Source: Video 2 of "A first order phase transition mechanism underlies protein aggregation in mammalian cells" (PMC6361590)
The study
The authors image small protein clusters in cultured mammalian cells, by super-resolution microscopy in fixed cells and lattice light sheet microscopy in living cells, and test how drugs affecting protein synthesis, folding or degradation, and depletion of RuvBL, alter them.

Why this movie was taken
It is one of two example movies following clusters over time in living cells. The cells express Synphilin1, a tracer of protein aggregates, fused to Dendra2 (imaged in its green, unconverted state, shown in grey). The line is probably MCF10A human breast epithelial cells; no drug treatment is stated. Spot brightness serves as a proxy for cluster size, but the signal also bleaches with time. Frames are probably maximum projections of a light sheet stack (0.3 µm steps). The large panel has two boxed regions; the two panels at right appear to be their enlargements. Coloured arrows were added by the authors to point out spots. The printed clock runs from 0 to 288 s; the methods give 15 s per volume. Scale bar 10 µm.

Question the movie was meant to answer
How do individual Synphilin1 spots behave over several minutes in a living cell, in position, number, size and brightness?

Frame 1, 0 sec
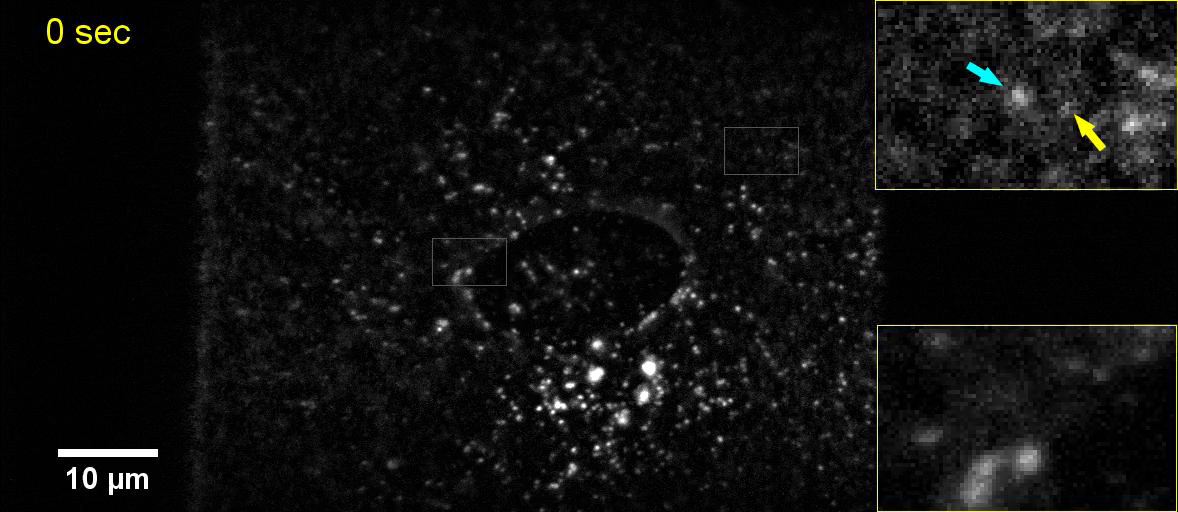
This cell already carries many separate clusters of what is probably misfolded protein. From other work, newly made or damaged chains that fail to fold expose sticky surfaces and cluster. Chaperones and AAA+ ATPases can pull such clusters apart, the proteasome and autophagy degrade the contents, and microtubule-dependent transport can gather small Synphilin1 inclusions into one aggresome near the centrosome (PMC3527391). Synphilin1-Dendra2 joins these clusters, so a spot's brightness roughly reports how much tracer it holds, although Synphilin1 expression can itself produce small inclusions (PMC3527391). The movie asks whether individual clusters move, grow, fuse or dissolve within minutes, with no drug treatment stated.

At the start clusters lie across the cytoplasm, with a wide range of brightness. The largest gather on one side of the nucleus, which fits collection near the centrosome, though no centrosome or microtubule marker confirms it. The nucleus largely excludes the tracer, and the spots over it probably lie above or below it in the projection. In the peripheral enlargement, one marked cluster is distinct while its neighbour, just over 1 µm away, barely rises above background, perhaps a small assembly. Beside the nuclear edge, an elongated cluster abuts a rounder one; a single frame cannot show whether they are merging.

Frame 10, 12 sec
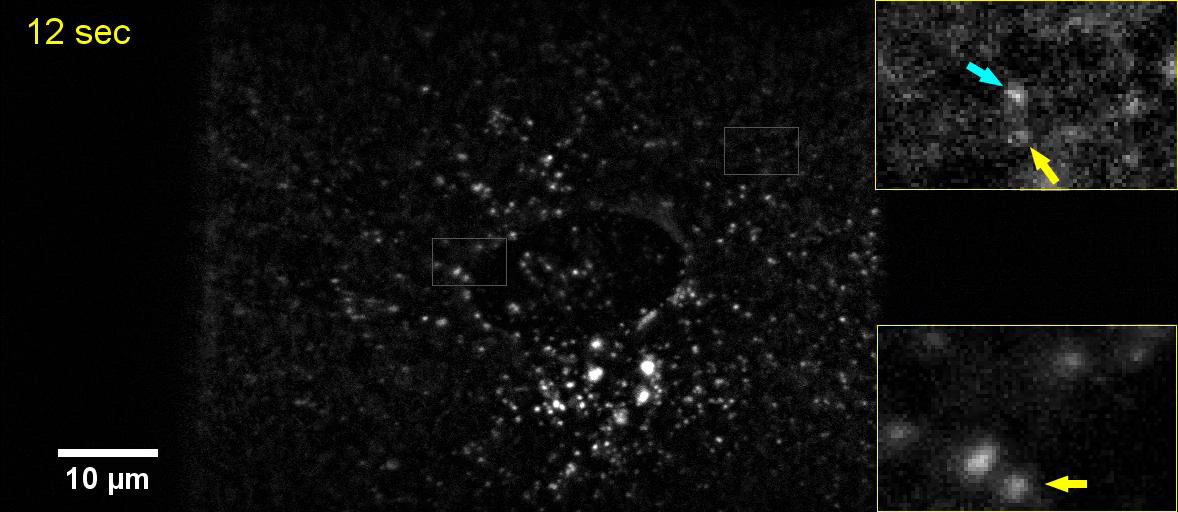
Small clusters are mobile within seconds, while the largest stay almost still. The four biggest, beside the nucleus, keep their positions and spacing, as expected if they are too large to diffuse through the crowded cytoplasm or are held by the cytoskeleton. In the peripheral enlargement, the brighter marked cluster shifts only about 0.15 µm, but the faint one, if the authors' arrow follows the same object, travels about 1.4 µm around it. That is roughly 0.1 µm/s, within reach of diffusion or of brief motor-driven runs; one step cannot tell them apart. Their separation stays just over 1 µm, so they have not yet come together.

At the nuclear edge, the elongated and round clusters have given way to two rounded spots about 1 µm apart. This shows no fusion so far; the elongated one may have been two overlapping clusters or one moving during the scan, and which spot is which remains uncertain.

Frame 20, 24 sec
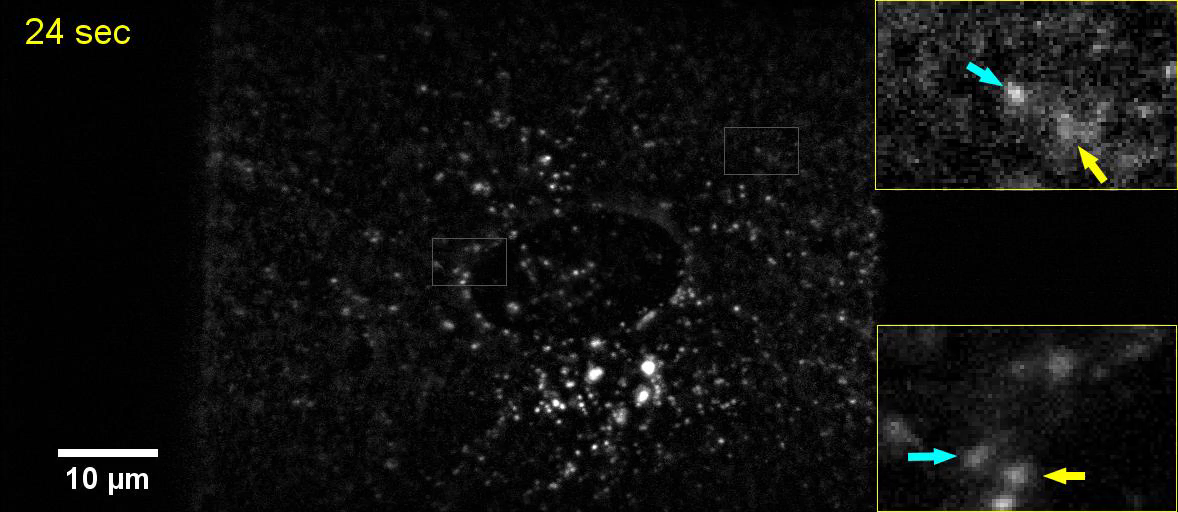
Small clusters keep shuffling past one another without joining, while the largest, beside the nucleus, stay in place. In the peripheral enlargement, the brighter cluster barely moves, but its faint partner, if the authors' arrow follows the same object, travels about 1.2 µm and widens their separation from about 1.1 to 1.5 µm. Its path has changed direction, which fits diffusion better than one sustained motor-driven run, though brief runs remain possible. It also looks broader and patchier; overlap with neighbours or movement during the scan could explain this without growth.

At the nuclear edge, a dim cluster now lies where the bright one was, and a bright spot has appeared about 1.2 µm away. The bright cluster probably moved, leaving a weaker neighbour visible or letting one arrive; splitting or loss of tracer is also possible. Bleaching alone would not add that bright spot. The two marked clusters, still about 1.1 µm apart, have not fused.

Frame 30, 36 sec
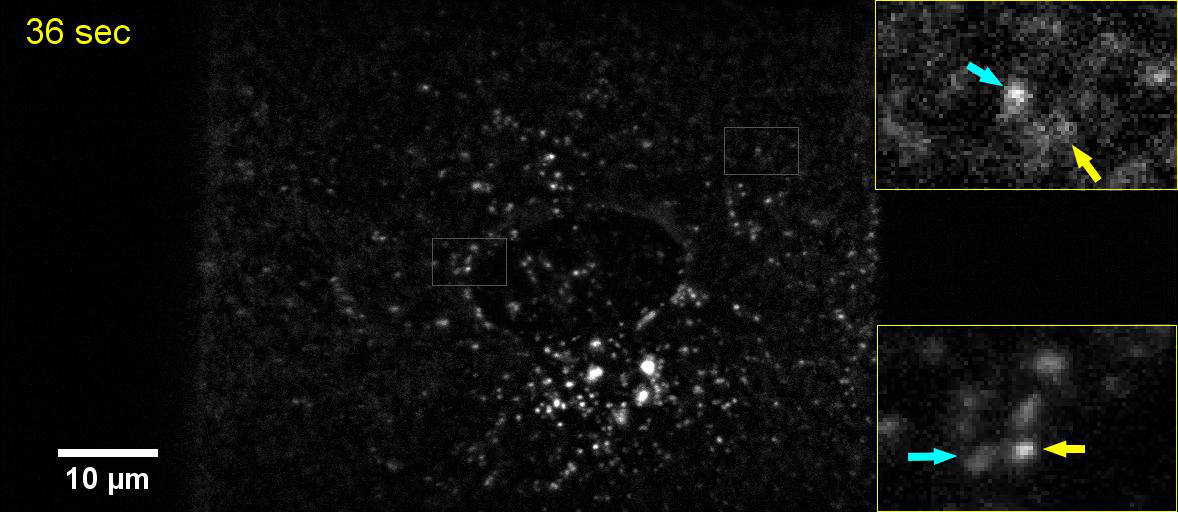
Nearby small clusters are moving quite differently over the same 12 s, so local surroundings or brief transport probably matter as well as cluster size. In the peripheral enlargement, both marked clusters hold almost still, about 1.4 µm apart. The faint one, mobile until now, has paused, perhaps snagged or confined. It is again dim and patchy, so its earlier broadening was not lasting growth.

At the nuclear edge, one marked cluster barely shifts, while the position marked as its partner moves about 0.7 µm and now holds a sharper, brighter spot. The unmarked bright cluster just below that partner has vanished from its place. The spot now marked carries about as much signal as that unmarked cluster did alone, only about half of what the two held together, so a merger is poorly supported. More simply, the unmarked cluster moved up about 1.4 µm and the partner became the elongated spot now above it, although 12 s steps cannot prove who is who. The marked pair, about 1.2 µm apart, remains separate, and the largest clusters beside the nucleus stay fixed.

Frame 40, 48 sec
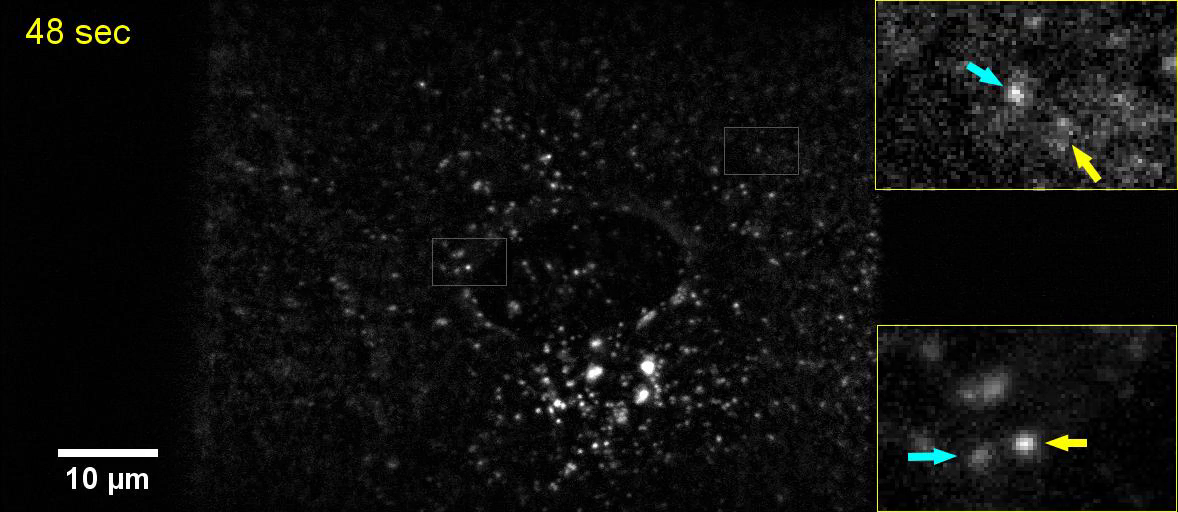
The marked clusters have settled while unmarked neighbours keep moving, so mobility here changes from moment to moment and from cluster to cluster. In the peripheral enlargement, the bright cluster and its faint partner stay about 1.4–1.5 µm apart. This second quiet interval for the faint one suggests it is confined or tethered, probably by cytoskeleton or membranes, although its signal is too weak to judge its size.

At the nuclear edge, the marked pair holds about 1.2 µm apart, each shifting by only about 0.1 µm. The brighter member stays bright and compact, which argues against a fleeting overlap at 36 s, and its signal stays close to that of the single bright cluster seen at 24 s, so simple movement still explains it better than a merger. The two clusters above it have left their places, and a brighter elongated one now lies over 1 µm away, where only faint signal was seen before. One or both probably moved there; its shape could be two clusters touching, fused or blurred by motion. The largest clusters beside the nucleus remain fixed.

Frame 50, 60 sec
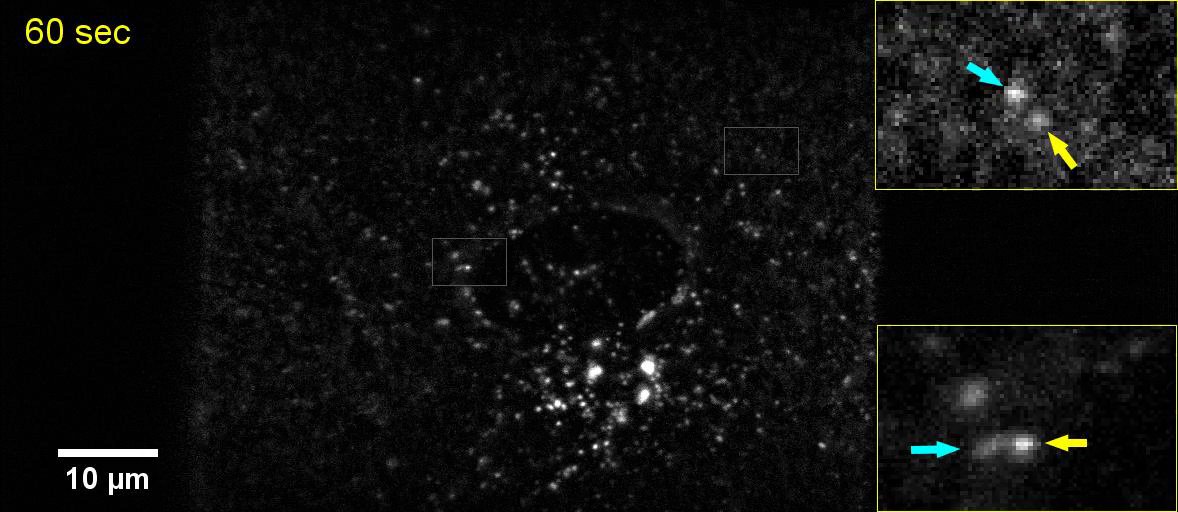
Both marked pairs have drawn closer, bringing clusters to within about a micrometre, where they could meet, but neither pair has clearly fused. In the peripheral enlargement, the bright cluster holds still while its faint partner, if still the same object, moves about 0.6 µm toward it, narrowing their separation from about 1.5 to 0.9 µm. Its earlier pause was therefore temporary, which argues against lasting tethering. It now looks rounder and more distinct, perhaps because it came to rest in one place rather than because it gained protein.

At the nuclear edge, the brighter marked cluster stays fixed, while the dim one becomes elongated and its signal reaches its neighbour. They may be touching, but motion during the scan, a third small cluster between them or overlap at different depths would look the same. The elongated cluster above has become a single rounded spot, consistent with coalescence, reorientation or less motion blur. The largest clusters beside the nucleus remain fixed.

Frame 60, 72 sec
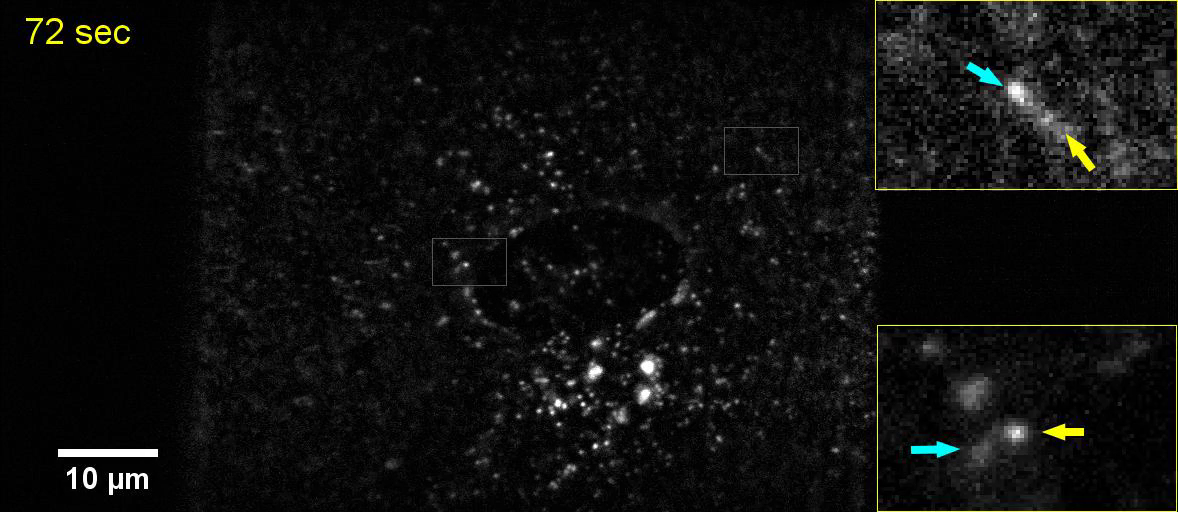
The peripheral pair's approach has not ended in a clean merger: the faint cluster is now drawn out along a line pointing at its bright partner. The bright cluster holds its place, while the faint signal runs from it as a dim streak with a small peak about 1 µm away and an end, where the arrow now points, about 1.6 µm away. The faint cluster may have moved outward along a track during the scan, perhaps on a microtubule, but a row of small clusters would look similar. A thread of material stretching between the two is possible, but the signal is too weak to show it.

At the nuclear edge, the bright marked cluster shifts about 0.3 µm, and the dim elongated one still points at it, now at a steeper angle. This persistence makes momentary motion blur a poorer explanation for the bridge and fits loose contact, though overlap or an intervening cluster remains possible. The bright cluster stays compact, so the two have not fused. The largest clusters beside the nucleus remain fixed.

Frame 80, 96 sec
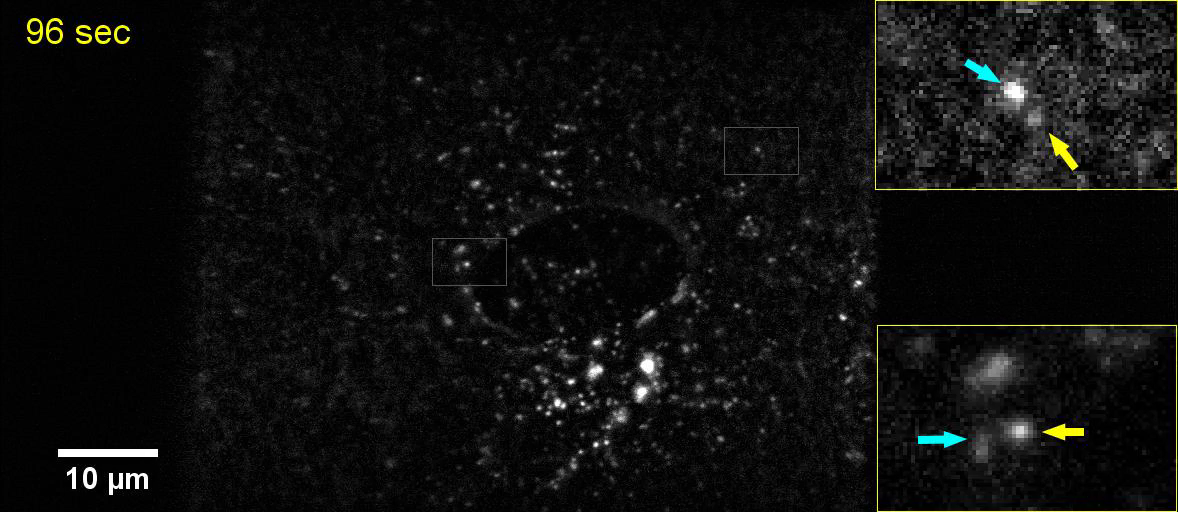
Brief closeness still is not becoming lasting union: the peripheral pair moves nearer while the apparent contact at the nuclear edge comes apart. In the peripheral enlargement, the streak shrinks within 12 s to one compact faint spot about 1.0 µm from its bright partner, then about 0.85 µm. That spot matches the streak's inner peak, so the outer end marked at 72 s was probably a separate small cluster or motion blur. Meanwhile the bright partner has gradually reached about 1.6 times its signal at 12–24 s, while other small clusters followed over the same time typically lose about a fifth. It has probably gained tracer, although entering the imaged depth more fully could look the same; its marked neighbour has not merged with it, so that is not the source.

At the nuclear edge, the dim marked cluster still reaches toward its partner at 84 s, but by 96 s it turns more upright and a darker gap separates them, about 1 µm apart. Any contact was therefore loose, or the bridge was overlap. The larger cluster above jumps about 1.2 µm, then moves partway back and elongates, which favours fluctuating motion over one sustained motor run. The largest clusters beside the nucleus stay nearly fixed.

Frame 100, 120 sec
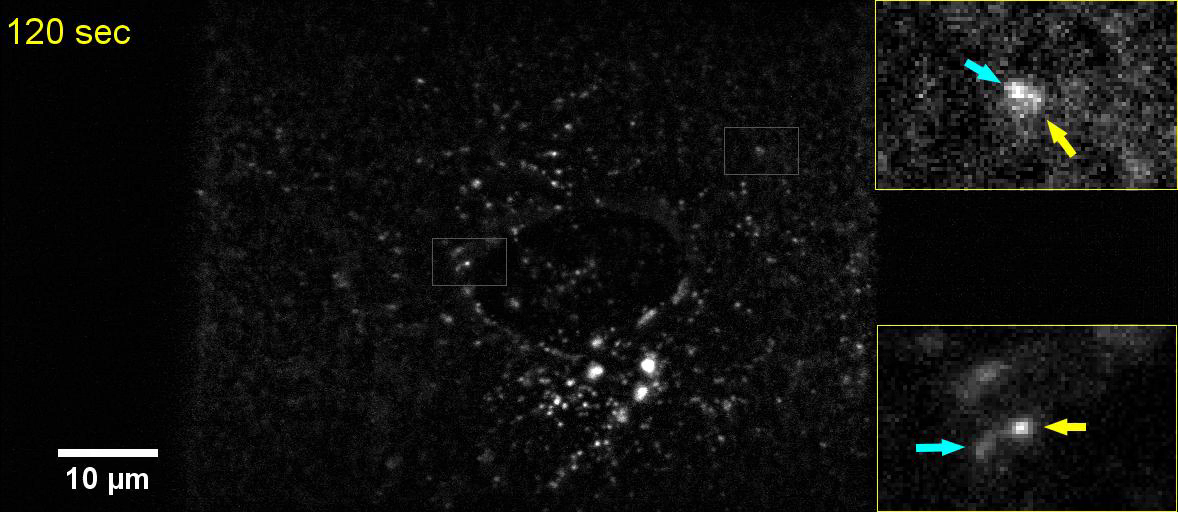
The faint peripheral cluster has now closed in on its bright partner, the best candidate so far for two clusters meeting. Their separation shrinks from about 0.85 to 0.7 and then 0.5 µm, and their signals now join into one elongated spot with two peaks still just distinguishable. The approach has gone the same way since 84 s, but at only about 0.01 µm/s, far below typical motor speeds. Confined diffusion or a shared, slowly shifting cytoskeletal or membrane support is therefore more likely than one sustained run. They may be touching, but overlap at different depths remains possible, and fusion is not shown.

At the nuclear edge, the dim marked cluster again curves toward its partner, still about 1 µm away. The gap at 96 s was thus not a lasting separation; loose contact or repeated overlap both fit. The larger cluster above fades and spreads while the bright marked one stays compact, so uniform bleaching is a poor explanation; motion blur or loosening is possible. The largest clusters beside the nucleus remain fixed.

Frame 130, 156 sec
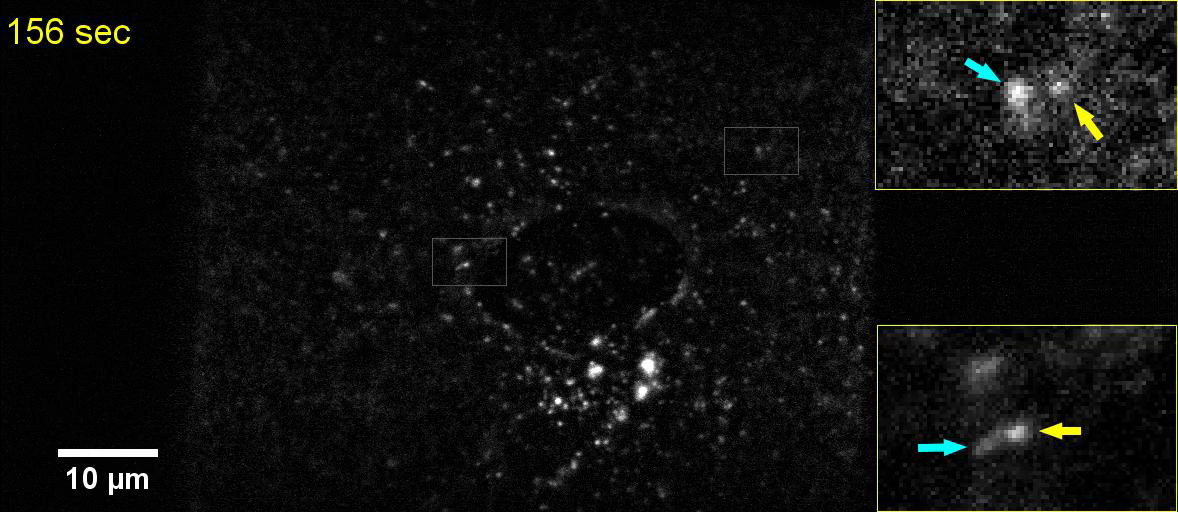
The peripheral pair's meeting did not last, so coming within half a micrometre is not enough to make these clusters fuse. The bright cluster holds its place while its faint partner ends about 1.0 µm away as a separate spot. If the authors' arrow is right, the partner jumped out to about 1.4 µm by 132 s, returned to 0.65 µm, then left again. A second peak stayed beside the bright cluster during that jump, however, so a simpler reading is slow drift from 0.5 to 1.0 µm, with a different cluster marked at 132 s. Both fit weak or no adhesion; splitting after brief contact cannot be excluded.

At the nuclear edge, the bright marked cluster dims by more than a quarter at 144 s, partly recovers by 156 s, and joins its neighbour in one tapered streak at both times. Closer contact or early coalescence is possible, but so are overlap and blur; bleaching alone would be neither so abrupt nor reversible. The larger cluster above rounds up nearly in place. The largest clusters beside the nucleus remain fixed.

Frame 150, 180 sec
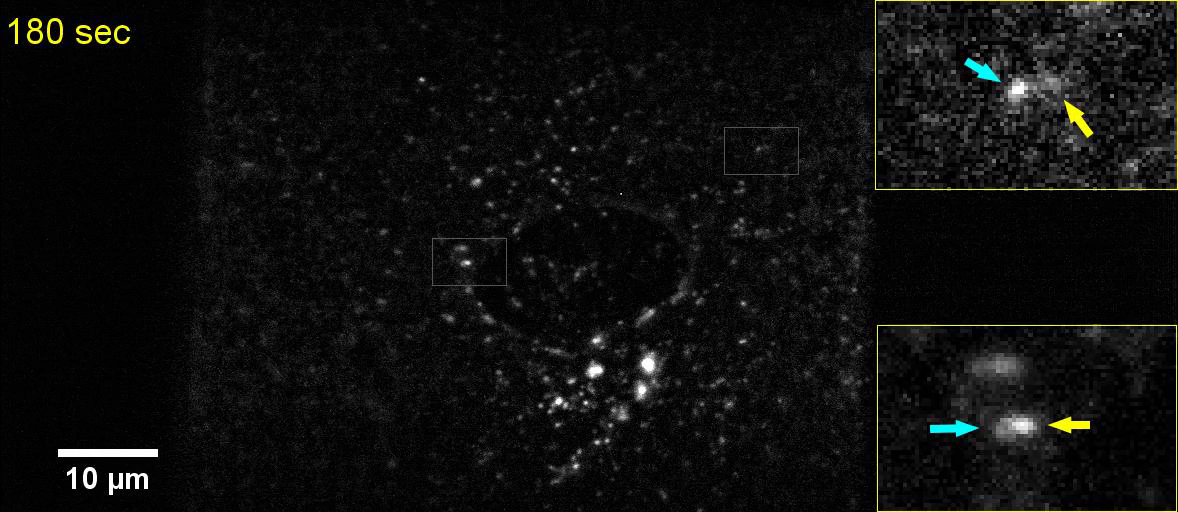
The nuclear-edge pair closes up in the last 12 s, making it now the stronger candidate for coalescence. Through 168 s the dim cluster remains a tail whose far end lies about 0.9 µm from its bright partner. By 180 s the two form one compact, brighter body, with a bright peak and a dimmer shoulder only about 0.45 µm apart. The dim cluster shifts most, about 0.6 µm, while the bright one moves only about 0.2 µm. This brightening runs against bleaching and fits tracer being gathered into a smaller volume, although overlap or a sharper view would do the same. The cluster above stretches in the same direction, so shared motion during the scan may contribute. The uneven body shows that mixing, if begun, is incomplete.

In the periphery, the faint cluster becomes diffuse but stays beside its bright partner, about 0.8 µm away at 180 s, so its earlier retreat was not an escape. The pair probably shares a confined space without firmly adhering. The largest clusters remain fixed.

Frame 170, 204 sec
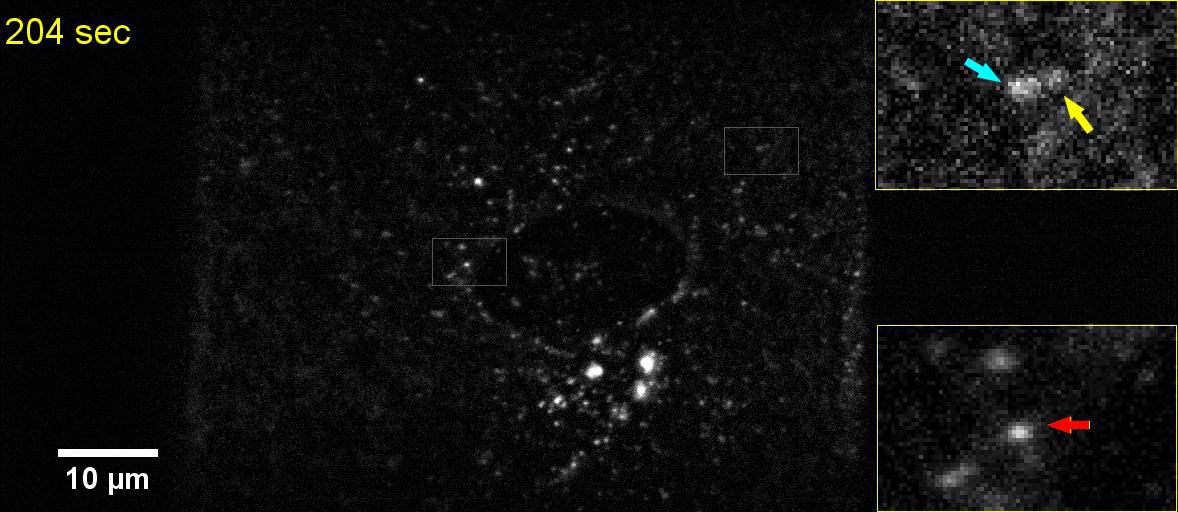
The nuclear-edge pair resolves into one compact, round cluster, which the authors now mark with a single arrow, but its tracer does not add up as a simple merger should. At 192 s the dim cluster is still a shoulder on its bright partner; by 204 s the shoulder is gone and the remaining cluster carries only about 60% of the pair's signal, close to what the bright member held alone before they joined. An elongated cluster has meanwhile appeared about 2 µm away, on the side where the shoulder pointed, in a place nearly empty at 192 s, and it carries roughly the missing amount. The dim cluster may therefore have left in one jump of nearly 2 µm. Fusion with loss of tracer or focus, plus an unrelated arrival, is still possible.

On the side of the nucleus away from the largest clusters, a broad cluster turns compact and about 40% brighter within 12 s, by 192 s. A small neighbour had lain against it at 168 s but was already gone at 180 s, so coalescence, compaction or a change of depth could each be involved.

In the periphery, the pair stays about 0.8–0.9 µm apart, still unfused. The brighter member dims and broadens after 192 s, too suddenly for bleaching; motion, defocus or loosening could explain it. The largest clusters remain fixed.

